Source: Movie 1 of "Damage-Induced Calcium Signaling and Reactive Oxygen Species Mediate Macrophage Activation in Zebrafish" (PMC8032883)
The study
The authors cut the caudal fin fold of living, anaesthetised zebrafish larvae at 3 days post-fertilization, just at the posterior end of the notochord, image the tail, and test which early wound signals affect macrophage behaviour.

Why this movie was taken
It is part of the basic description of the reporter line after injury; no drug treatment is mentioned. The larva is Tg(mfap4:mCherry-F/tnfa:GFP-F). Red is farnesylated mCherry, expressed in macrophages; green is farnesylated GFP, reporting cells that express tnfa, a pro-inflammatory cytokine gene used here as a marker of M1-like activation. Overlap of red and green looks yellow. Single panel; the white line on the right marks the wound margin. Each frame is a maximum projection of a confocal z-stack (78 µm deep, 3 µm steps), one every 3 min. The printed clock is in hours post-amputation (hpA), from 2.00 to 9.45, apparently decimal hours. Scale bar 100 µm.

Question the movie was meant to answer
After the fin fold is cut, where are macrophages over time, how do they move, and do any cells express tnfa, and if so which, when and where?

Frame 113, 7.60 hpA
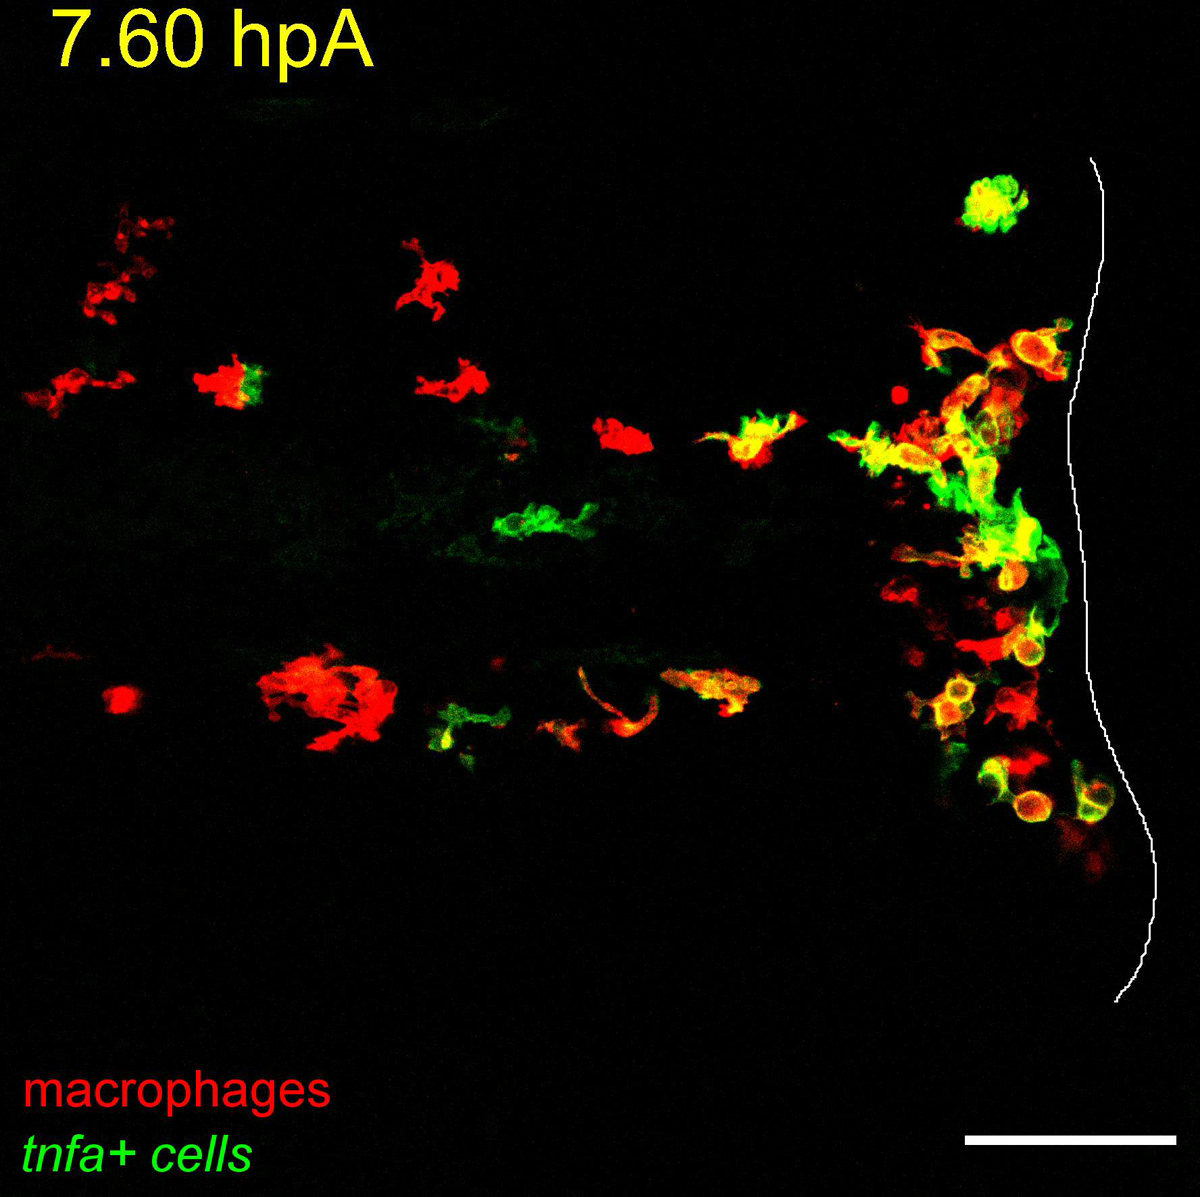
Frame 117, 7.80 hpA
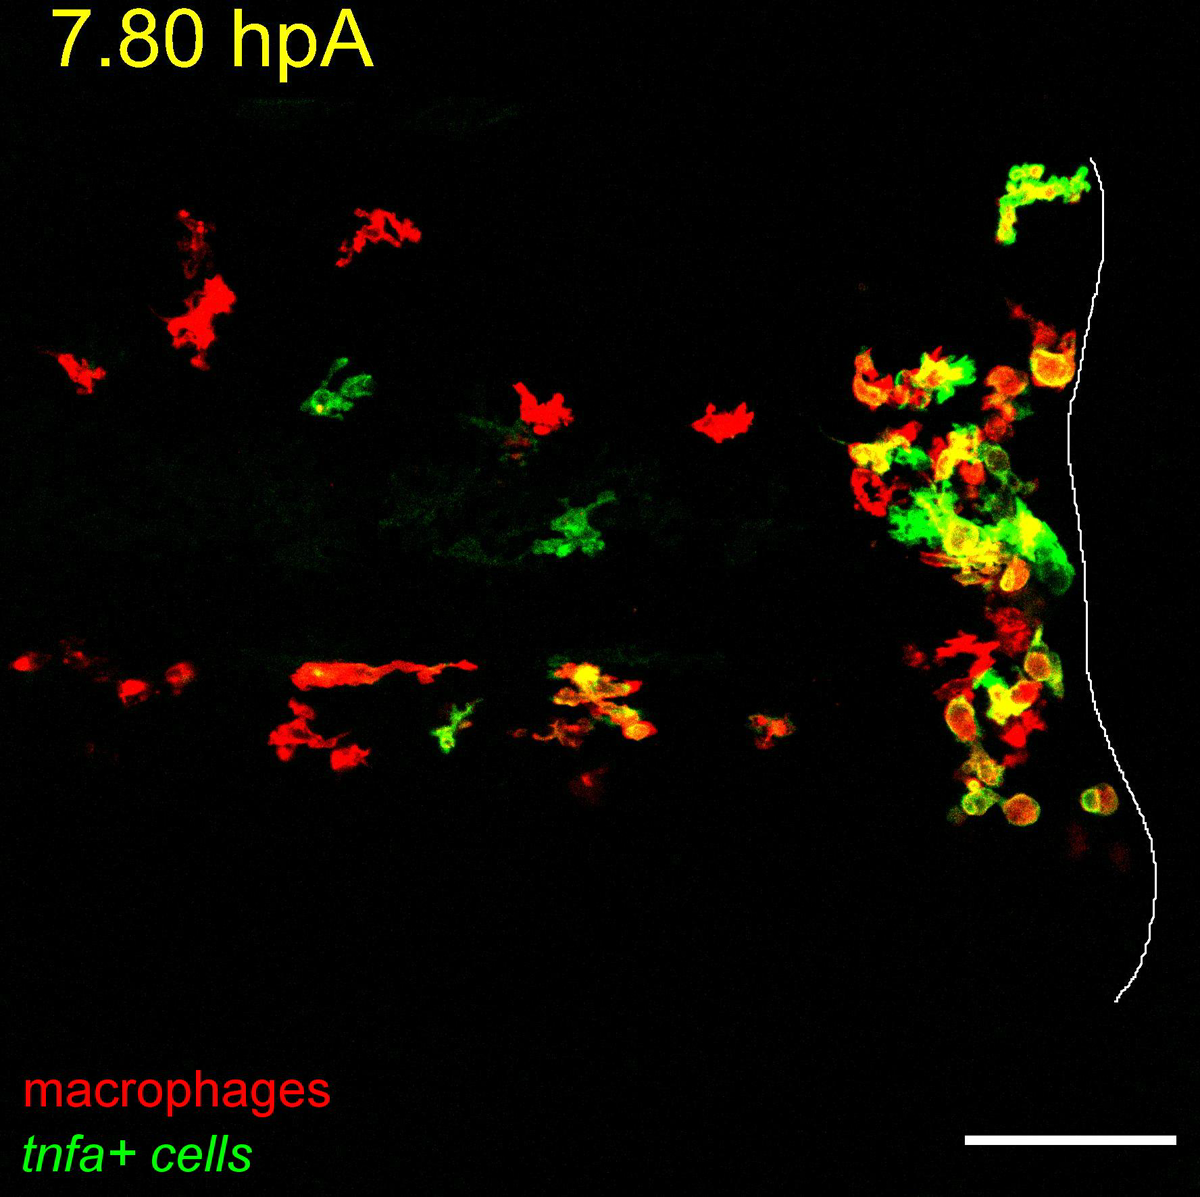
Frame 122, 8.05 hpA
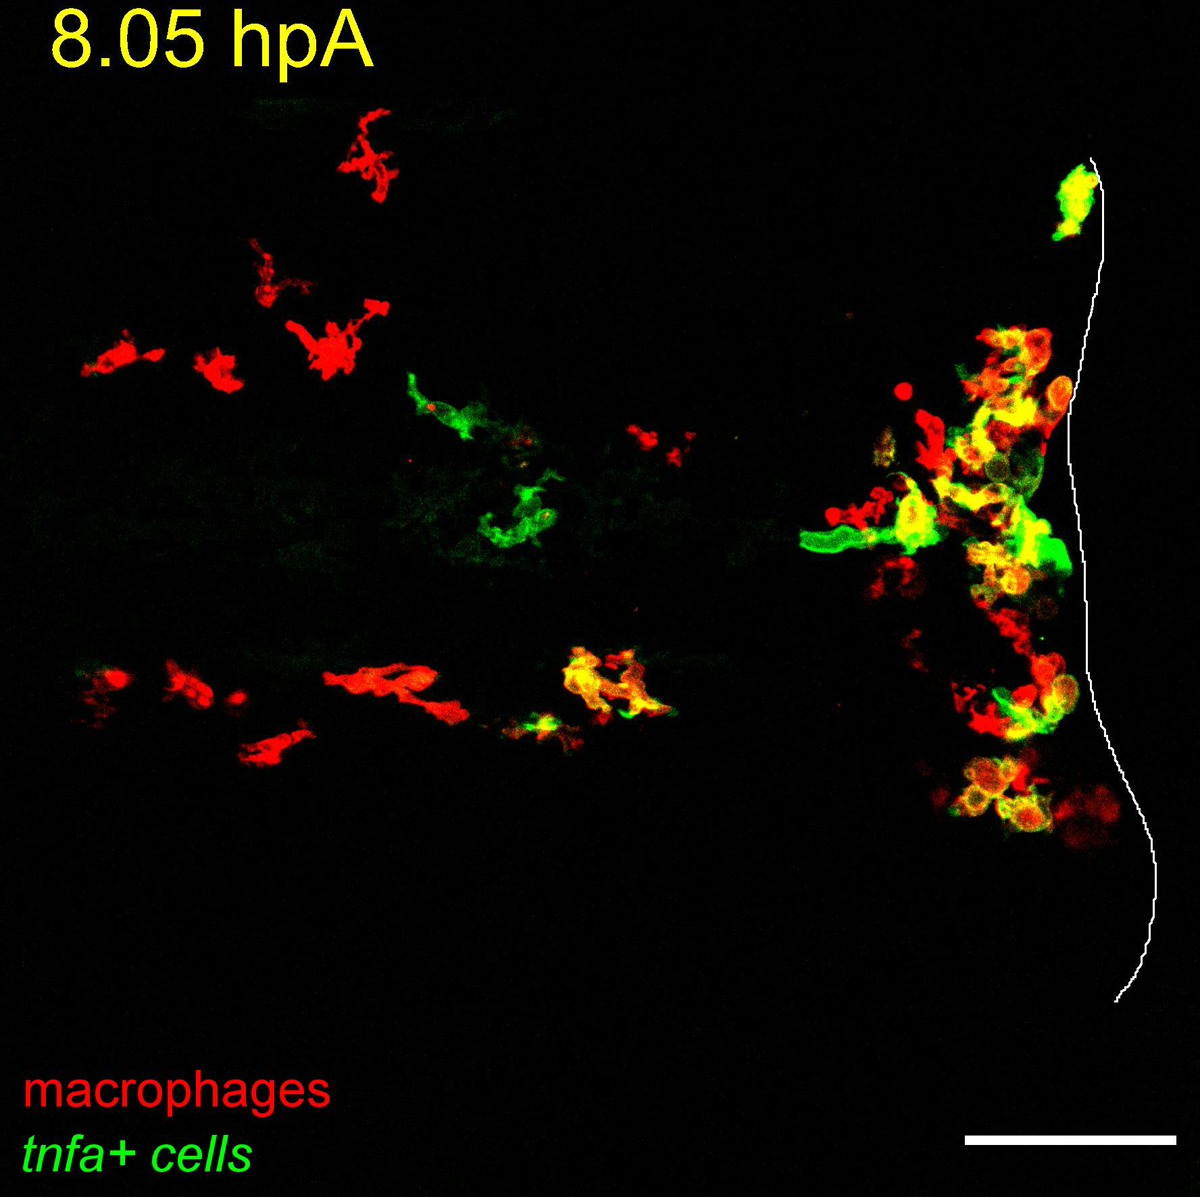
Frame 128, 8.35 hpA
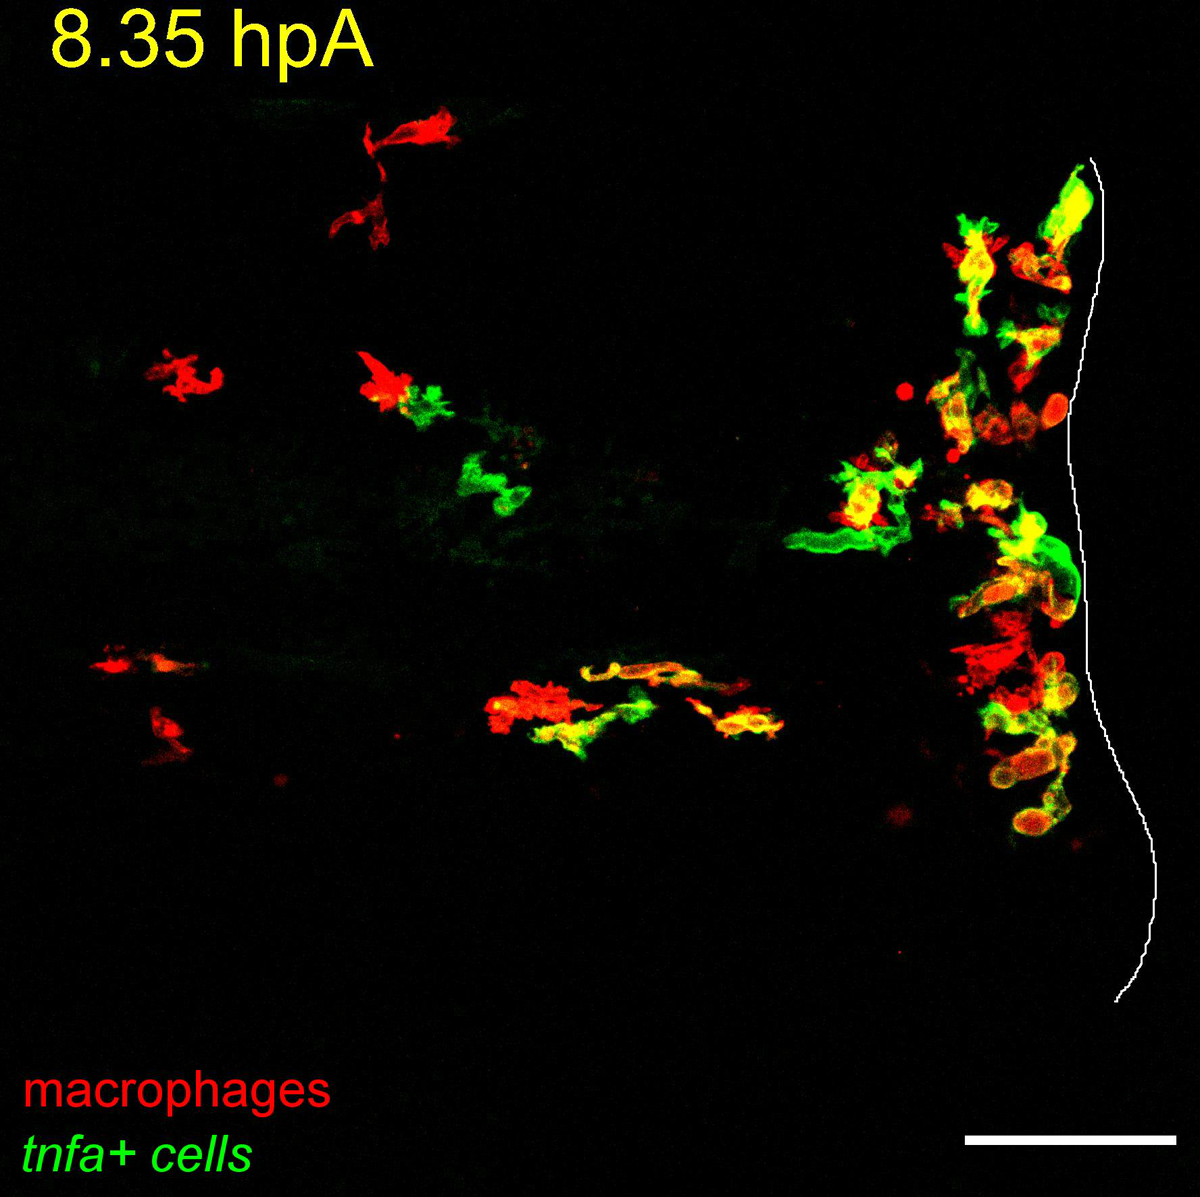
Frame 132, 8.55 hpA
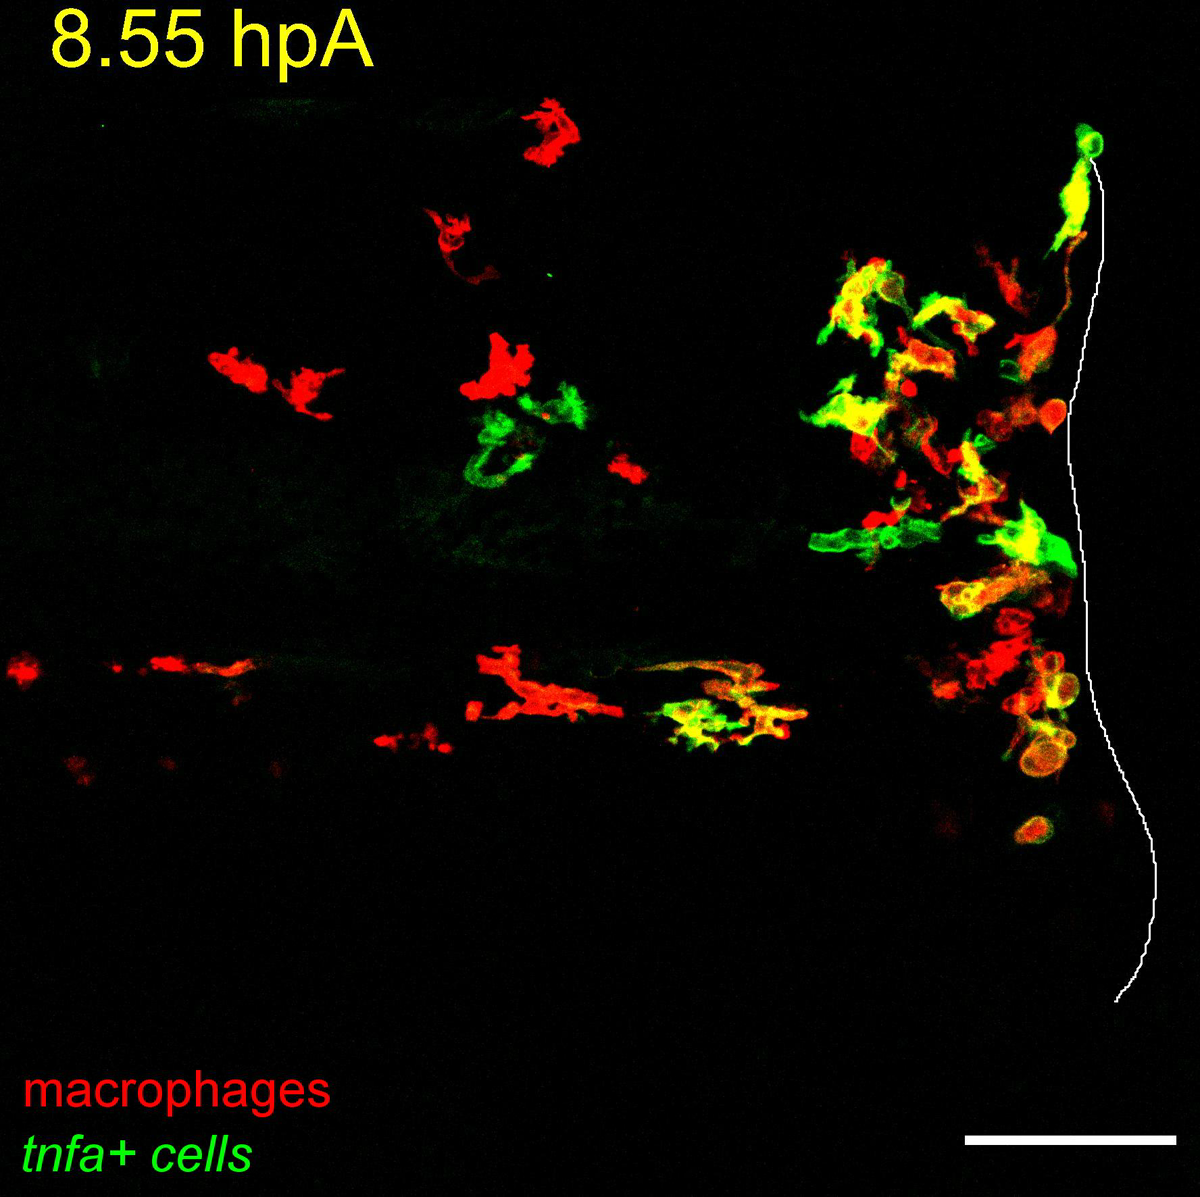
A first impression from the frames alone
Late recruits stay tnfa-negative although early cells at the same distance activated en route. Seen: a fin-fold macrophage gained GFP-F about 260 µm from the cut before 2.8 hpA, and other forward cells were GFP-F-positive up to about 6.5 hpA. Forward macrophages after about 8 hpA are nearly all mCherry-only; the notes measured about 2% clearly positive area beyond 200 µm from 8.90 hpA. Inference: the ability to switch on tnfa at a distance seems to close with time. A long-range signal could decay, or early fin-resident and later blood-forming-tissue-derived macrophages could differ. The positive cells may also simply have left for the wound, leaving a negative remainder.

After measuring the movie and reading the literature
Late dorsal macrophages travel without switching on tnfa
In one wounded zebrafish tail, upper-side macrophages more than 200 µm from the cut often carried the reporter for an inflammation gene during the first six to seven hours, but those seen there after about seven and a half hours almost never did, while on the lower side some still did.

When a zebrafish tail fin is cut, macrophages walk to the edge and many switch on tnfa. The first reader proposed that early cells do this on the way and late ones do not, on both approach routes.

What could not be tested comes first. This is one larva; the only other movie shows calcium in skin cells; cells carry no origin label. The paper's control tails at 6 hours, seven images from Figs 2, 3, 5, 6, 7 and S2, show GFP mainly near the wound, so strong early activation at a distance may be peculiar to this larva.

On the dorsal side the description holds. Among mCherry+ objects 200-300 µm from the cut, 92/127, 46/57 and 35/47 object-frames are GFP-positive in three windows up to 7.55 hours, then 0/17 and 0/61; farther out the pattern is the same. In single frames, 6/9 forward cells are positive at 6.40 hours and 0/7 at 7.60. Background and bleaching do not explain it.

Is this more than positive cells leaving? They do leave. But of four late cells traced walking in, none gained GFP, and one was followed for 2.65 hours from 387 to 126 µm. Four early cells gained GFP, one at 370-390 µm and another after a lag of about 1.2-2 hours at 320-330 µm. The early ones were picked because they turned green. With similar exposure of negative cells (10.5 and 10.0 cell-hours), four onsets against none has a chance of about 0.07, so loss of induction is suggested, not shown. Late negativity also extends inside 200 µm (3/13 and 6/19 at 120-200 µm), so it is not specifically about distance.

On the ventral side the claim fails. At 200-300 µm, 38/40 object-frames are positive at 7.6-8.45 hours, and one cell switched on between 6.70 and 7.75 hours.

The source paper describes activation at the wound up to 7.6 hours and does not compare early and late forward cells. Activation before arrival (PMC4521581) and an early positive, later negative succession in the fin (PMC5596562) are known. What is left is narrow: the change appears on the dorsal approach route by 7.6 hours and not on the ventral one, in one animal. The cause, whether signal decay, cell origin or simple turnover, is untested. Photoconversion before the cut and a second cut at 6 hours in several larvae would decide.

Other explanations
1. Positives left, negatives are a remainder. For: positives approach the wound. Against as sole cause: late traced cells, 0 of 4, stayed negative while walking in. Sole cause 0.3; contributes surely.
2. Too little time in view. For: L2, L3 and L5 were watched 0.7-1.9 h and E2 took about 1.2-2 h. Against: L1, flat for 2.65 h, but that is one cell. 0.25.
3. Cell origin (early peripheral versus later haematopoietic-tissue cells). For: peripheral cells arrive earlier, 9.7 versus 14.5 h (PMC6413720), though both means lie at or after the end of this movie. Against: E2 and L1 both roam the dorsal fin fold. Untested, 0.2.
4. Artefact of display, bleaching or line shift. Against: static green unchanged, bright GFP elsewhere in the same frames; the line shift of about 16 µm is far below the 200 µm zone. <0.05.
5. One-larva or imaging-stress effect. For: control figures at 6 hpA show little distant GFP. 0.3.
6. Positive before the cut. Against: 0/4 dorsal forward objects positive at 2.00 h; uncut tail has no GFP (Fig 1B). Some early positives entered the field already green, so their place of onset is unknown.

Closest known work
Nearest: PMC5596562 (opened): tnfa+ macrophages peak at 6 hpA, tnfa- at 24-72 hpA, read as sequential recruitment of two subsets. Same: early positive, later negative. Differs: counts in the fin at fixed times. What is left as new is only the place and time: in one larva, the positive-to-negative change on the dorsal approach route at 6.5-7.6 hpA, not shared by the ventral route.
PMC4521581 (opened): 'From 5 hpA already activated macrophages ... arrived at the wound', so activation before arrival is known; movie to 7 h 48 min; the passages read report no later loss.
PMC6413720 (opened): peripheral macrophages arrive before haematopoietic-tissue ones; no single-cell tnfa.
PMC12861901 (opened): pooled macrophage RNA, tnfa up at 2 hpA; no position.
PMC8871371 (opened): about 70% TNFa- at 48 h after simple transection, wound region.
PMC6550045 (opened): tnfa:GFP share at 2 and 4 h, recruited cells only.

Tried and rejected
Automatic linking broke or swapped cells, so key cells were re-traced by hand. Pixel area was replaced by mCherry-object counts because green-only cells inflated late positivity. 'Both approach routes' was rejected on the ventral counts. Onset at 260 µm was corrected to about 370-390 µm. L4 was dropped (merges near frame 115). A fall within the dorsal 120-200 µm zone (20/20 at 6.5-7.55 h; 3/13 and 6/19 after 7.6 h) shows that late negativity extends closer than 200 µm, so the effect is not specific to distance. L1's identity before frame 105 is in a crowd; from frame 105 it is clear for 2.25 h.

